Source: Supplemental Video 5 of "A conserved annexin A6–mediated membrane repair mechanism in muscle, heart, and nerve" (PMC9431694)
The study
The authors use a laser to wound the plasma membrane of isolated mouse skeletal muscle fibers, cardiomyocytes and neurons, and study annexin A6, a calcium-dependent phospholipid-binding protein, either made by the cell as a GFP fusion or added from outside as purified protein.

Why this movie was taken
It is a high-resolution view of the injury site in an isolated myofiber, most likely from an Anxa6gfp mouse, lasered in the presence of recombinant annexin A6 fused to tdTomato. Red is this added protein; no other channel is shown and the fiber outline is not marked. Single panel, 19 frames, 300 by 300 pixels. The wound was made on the lateral membrane with a 920 nm laser for 1 s (spot about 0.4 µm). The paper does not say whether the frames are a time series or a focal series through depth; its z-stacks at wound sites used 250 nm steps. No clock or scale bar is printed.

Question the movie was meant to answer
Where is the added red protein found at the injury site, and what shape does the labelled material have?

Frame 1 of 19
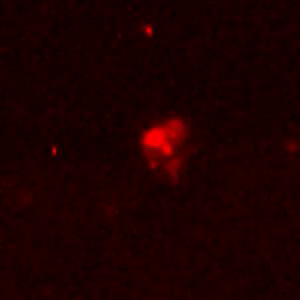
A skeletal muscle fiber is a long multinucleate cell bounded by the sarcolemma, a membrane that contraction strains and sometimes tears. When it tears, calcium floods in from outside. In muscle and other cells, annexins respond by binding the acidic phospholipids, such as phosphatidylserine, that damage exposes; annexin A6, with two annexin cores instead of one, can probably also bridge neighbouring membranes. Together they build a cap over the lesion, and excess damaged membrane can be shed as blebs or vesicles. Here annexin A6-tdTomato was supplied in the bath, where calcium is already high, so the experiment asks whether protein arriving from outside finds the wound, and what form the labelled membrane takes.

The wound has already gathered annexin A6: one compact, lobed cluster stands far above its surroundings. The fiber itself is probably the very faint haze on one side of it, and the cluster sits on that haze's edge, as a cap on the lateral membrane should. Intact sarcolemma, which should keep its phosphatidylserine on the inner leaflet, shows no labelled line along this edge. The cluster is uneven, with a dense core, a small dense neighbour and dimmer rounded or tapering lobes, as expected of heaped, folded or vesiculated membrane more than a smooth sheet. A few isolated puncta lie away from it, brighter ones in the bath and dimmer ones on the fiber, perhaps shed vesicles or protein aggregates. Dimmer lobes may simply sit out of focus, and later frames could represent either time or depth.

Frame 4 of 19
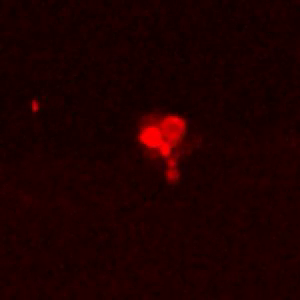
Annexin A6-tdTomato now marks the wound membrane as distinct round bodies. The dim lobe beside the dense core first looks like a filled disc and then becomes a ring with a darker centre, which is what protein bound to the surface of a hollow bleb or vesicle would give. The tapering lobe, which lies over the fiber, resolves into a short chain of two beads, probably small vesicles or a constricted membrane tubule. The core stays solid, so it could be tightly packed membrane or dense protein, but its signal is saturated and would hide detail.

These bodies sharpen in place while a small lobe near the core fades, and a faint haze appears on its other side. The faint edge of the fiber also creeps outward while the core holds still. That pattern fits focus moving through a fixed structure and toward the widest part of a round fiber better than new growth, though continued annexin binding, swelling or movement of the fiber is not excluded.

The bright isolated puncta in the bath change position or vanish between frames, so they are probably drifting particles. A few dim ones on the fiber keep their places and only fade, so they are probably attached to its surface and leaving focus.

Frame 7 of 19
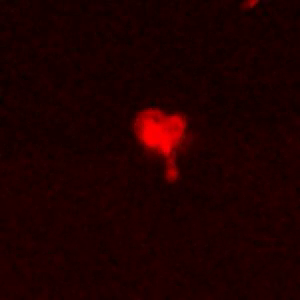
Annexin A6 coats a second rounded body at the wound. The haze beside the dense core strengthens over successive frames into a curved rim with a small dark gap between rim and core, so this is probably another hollow bleb or vesicle, or a fold of membrane arching over the core. The repair material therefore looks like a cluster of several annexin-coated membrane bodies packed together, not one continuous sheet.

The first ring keeps its dark centre, so its label stays at the surface and does not fill in, while the core broadens and merges with its small neighbour. One body coming into view beside another that hardly changes, with the whole cluster staying put, again fits focus passing through bodies at different depths, though annexin binding to newly exposed membrane could also build the second rim.

The two beads now read as a thin stalk ending in one bead, which favours a membrane tubule or strand over separate vesicles, although blur could join them. The stalk points into the fiber while the round bodies bulge toward the bath, so it is more likely membrane along the wound track or an invagination than a tether for a vesicle leaving the cell. The stray particles still come and go, and the surrounding sarcolemma remains unlabelled.

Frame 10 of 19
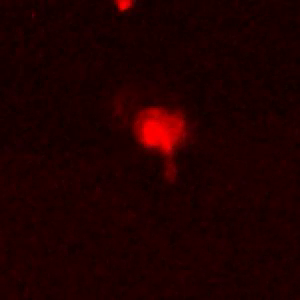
Annexin A6 stays concentrated on the same membrane cluster, with no sign that the wound sheds a body or that label spreads along the sarcolemma. The right-hand ring gradually loses its dark centre and becomes a dim, even lobe, and the gap beneath the rim over the core fills in. A hollow bleb would look like this as focus moves from its middle toward its cap; membrane collapse or annexin filling the interior is possible but less likely, since both bodies blur together without shifting.

The stalk stays joined to the cluster while its terminal bead dims and blurs into it, which fits a tether leaving focus. Bleaching alone should also dim the rim, which holds its signal. The core remains solid throughout, so if this is a depth series, annexin-rich material there is probably thick, though saturation could hide internal structure.

A faint arc appears beside the cluster only in the latest frame, and could be deeper membrane or another passing particle.

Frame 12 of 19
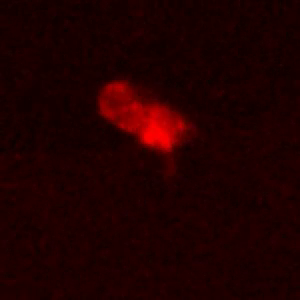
Annexin A6 now marks a third and larger membrane body, joined to the side of the cluster away from the first ring and bulging into the bath. The faint arc was evidently its edge, which makes a passing particle unlikely. The body appears at nearly full width as a dim disc, then gains a brighter rim around a darker centre, as expected of protein coating a hollow bleb. A smaller rounded compartment seems to link it to the core, so the repair material looks like connected or closely apposed blebs, perhaps held together by annexin bridging.

The disc-to-ring sequence, the fading stalk and the shrinking core still suggest focus moving through depth. However, the new body first appears where the arc was, then steps sideways by more than half its own width in a single frame, while the core hardly moves. A steeply tilted bleb could do this in a depth series, but so abrupt a step is at least as well explained by a flexible bleb swaying or extending. Real movement probably adds to any change of focus.

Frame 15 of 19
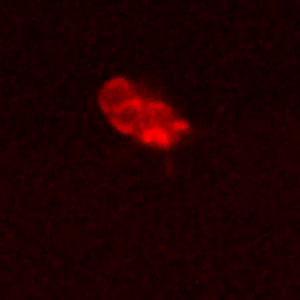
Annexin A6 now outlines a cluster of hollow membrane compartments pressed together like soap bubbles. The small link beside the core opens into a clear ring, and a curved wall sharpens between it and the larger outer bleb until the two stand apart as neighbours. That shared wall is brighter than most of the outer rim, as expected if two coated membranes lie back to back, perhaps bridged by annexin A6, though a wall seen edge-on would also look brighter. Bath protein probably reached this interface through a cleft or bound before the blebs met.

A third darker-centred compartment emerges above the core, and a compact spot sharpens at the cluster's far end, perhaps a small vesicle or fold. The core shrinks and becomes two-lobed, so its earlier solid look was partly blur or saturation.

The outer bleb now holds its new position, which weakens both steady growth and a tilted bleb sliding through focus; its earlier sideways step was more likely a brief real movement. Walls sharpening nearly in place are still easiest to explain by a change of focus, without proving it.

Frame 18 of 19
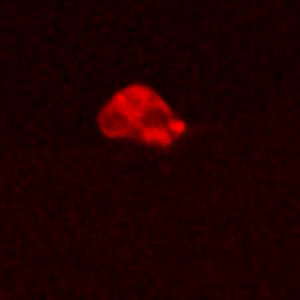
Annexin A6 now marks a differently arranged group of membrane compartments, while the two-lobed core and the compact body at the far end stay anchored. The outer bleb dims and its top draws back toward the cluster by more than a third of its width in one frame, and by the next frame it is gone. No free body drifts away, so it more likely collapsed, merged or left focus than was visibly shed. The rounded compartment beside it shifts into the vacated flank, and a strongly labelled dome then rises between it and the compartment above the core, whose dark centre becomes much clearer.

Focus passing from one layer of stacked blebs to another could explain part of this. However, the outline changes so much between neighbouring frames that flexible blebs collapsing or rearranging is probably involved.

The dark centres fit annexin bound to phospholipid at bleb surfaces. They do not prove that the blebs are sealed, because unbound protein in the bath is also nearly invisible. Label still does not clearly spread along the surrounding sarcolemma; only a very faint short streak leaves the end body along the fiber's edge in the latest frame.

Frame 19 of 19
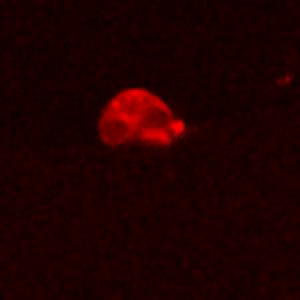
Annexin A6 ends the movie confined to the wound, on a domed cap that looks compartmented inside. The rising dome and its flanking compartments now share one smooth, almost continuous outer rim. Labelled walls and small dense spots divide the interior around two clear dark spaces. This could be several blebs pressed together, or one large bleb holding smaller vesicles and folds.

The flank compartment sits slightly lower and its dark centre widens, while the core's two lobes join into a flat band and the compact end body holds its place. The cap's fairly straight base lies along the faint edge of the fiber and its dome faces the bath, which places most of the labelled membrane outside the cell. Such uneven shifts fit soft blebs settling against each other, but a new focal plane could also produce them.

A new isolated particle far from the cap lies on the bath side and is probably drifting, since nothing was seen leaving the wound. The frames show where the added protein binds, not whether the membrane has resealed.

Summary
When the sarcolemma tears, damaged membrane is exposed to calcium and to annexins that bind acidic phospholipids. In this movie, annexin A6 supplied from outside the fiber is already concentrated at the wound in frame 1, so its arrival was not recorded. It stays there through frame 19, and label does not clearly spread along the surrounding membrane.

The compact cluster resolves into a dense core, ring-like bodies and a beaded stalk (frames 4 to 7). A larger hollow body joins its flank (frames 10 to 12), and adjoining compartments separated by labelled walls become clear by frame 15. The outer body draws back and disappears (frames 16 and 17), and a dome emerges over the remaining compartments (frames 18 and 19).

Annexin A6 probably coats blebs and vesicles of damaged membrane, and may bridge them. Focus probably changes during the movie: discs become rings in place, spots on the fiber fade without moving, and the fiber's faint edge creeps outward past a nearly still core. Blebs probably also move, because the outer one steps sideways by over half its width between frames 11 and 12 and draws back in frame 16. Frame intervals are unknown, so no rates can be given, and resealing was not measured.

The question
The movie answers this largely. Added annexin A6 collects in one confined cluster (all frames). A very faint haze, probably the fiber, ends at an edge that passes beneath this cluster; drifting particles appear only on the other side, in the bath. The labelled bodies therefore sit on the lateral membrane and bulge outward, while the stalk lies over the fiber. This agrees with other work placing the annexin cap on the outside of myofibers and myotubes (PMC7409186). In the same paper's Supplemental Movie 4, added annexin A6 overlaps the fiber's own annexin A6 cap at this position, but there it later also labels the neighbouring sarcolemma.

The labelled material is not a uniform plug or sheet. It has a dense core, a thin stalk (frame 7) and rounded, dark-centred compartments with labelled rims (clearest in frames 12, 15 and 19), ending as a domed, compartmented cap. This shape fits annexin-coated blebs or vesicles. The movie cannot settle whether these are sealed, whether their membrane is continuous with the sarcolemma, or how much of the change is time and how much depth.

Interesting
1. Labelled walls divide the cluster (frames 15 and 19). Annexin A6 may bridge neighbouring blebs, or two coated membranes may simply lie together. Confidence is moderate for the walls and low for bridging. Compare full-length protein with single-core mutants, and examine the walls by correlative electron microscopy.

2. A stalk with a terminal bead runs from the core over the fiber and fades until it is almost gone by frame 17. Pointing inward, it is more likely a tubule, a fold or membrane along the wound track than a vesicle being shed; Supplemental Movie 4 shows a longer labelled strand entering the fiber from its cap. Confidence is moderate that it is continuous and low on its identity. Timed z-stacks with a membrane dye and a T-tubule marker would test this.

3. The dense core persists while hollow bodies around it change, though it shrinks and dims as the movie proceeds. It may anchor the repair cap as packed membrane or annexin assemblies. Confidence is moderate that it persists and low on its composition, since its signal saturates in the early frames. Photobleaching recovery would test protein exchange; unsaturated imaging with a phosphatidylserine probe, and the fiber's own annexin A6-GFP, would test its makeup.

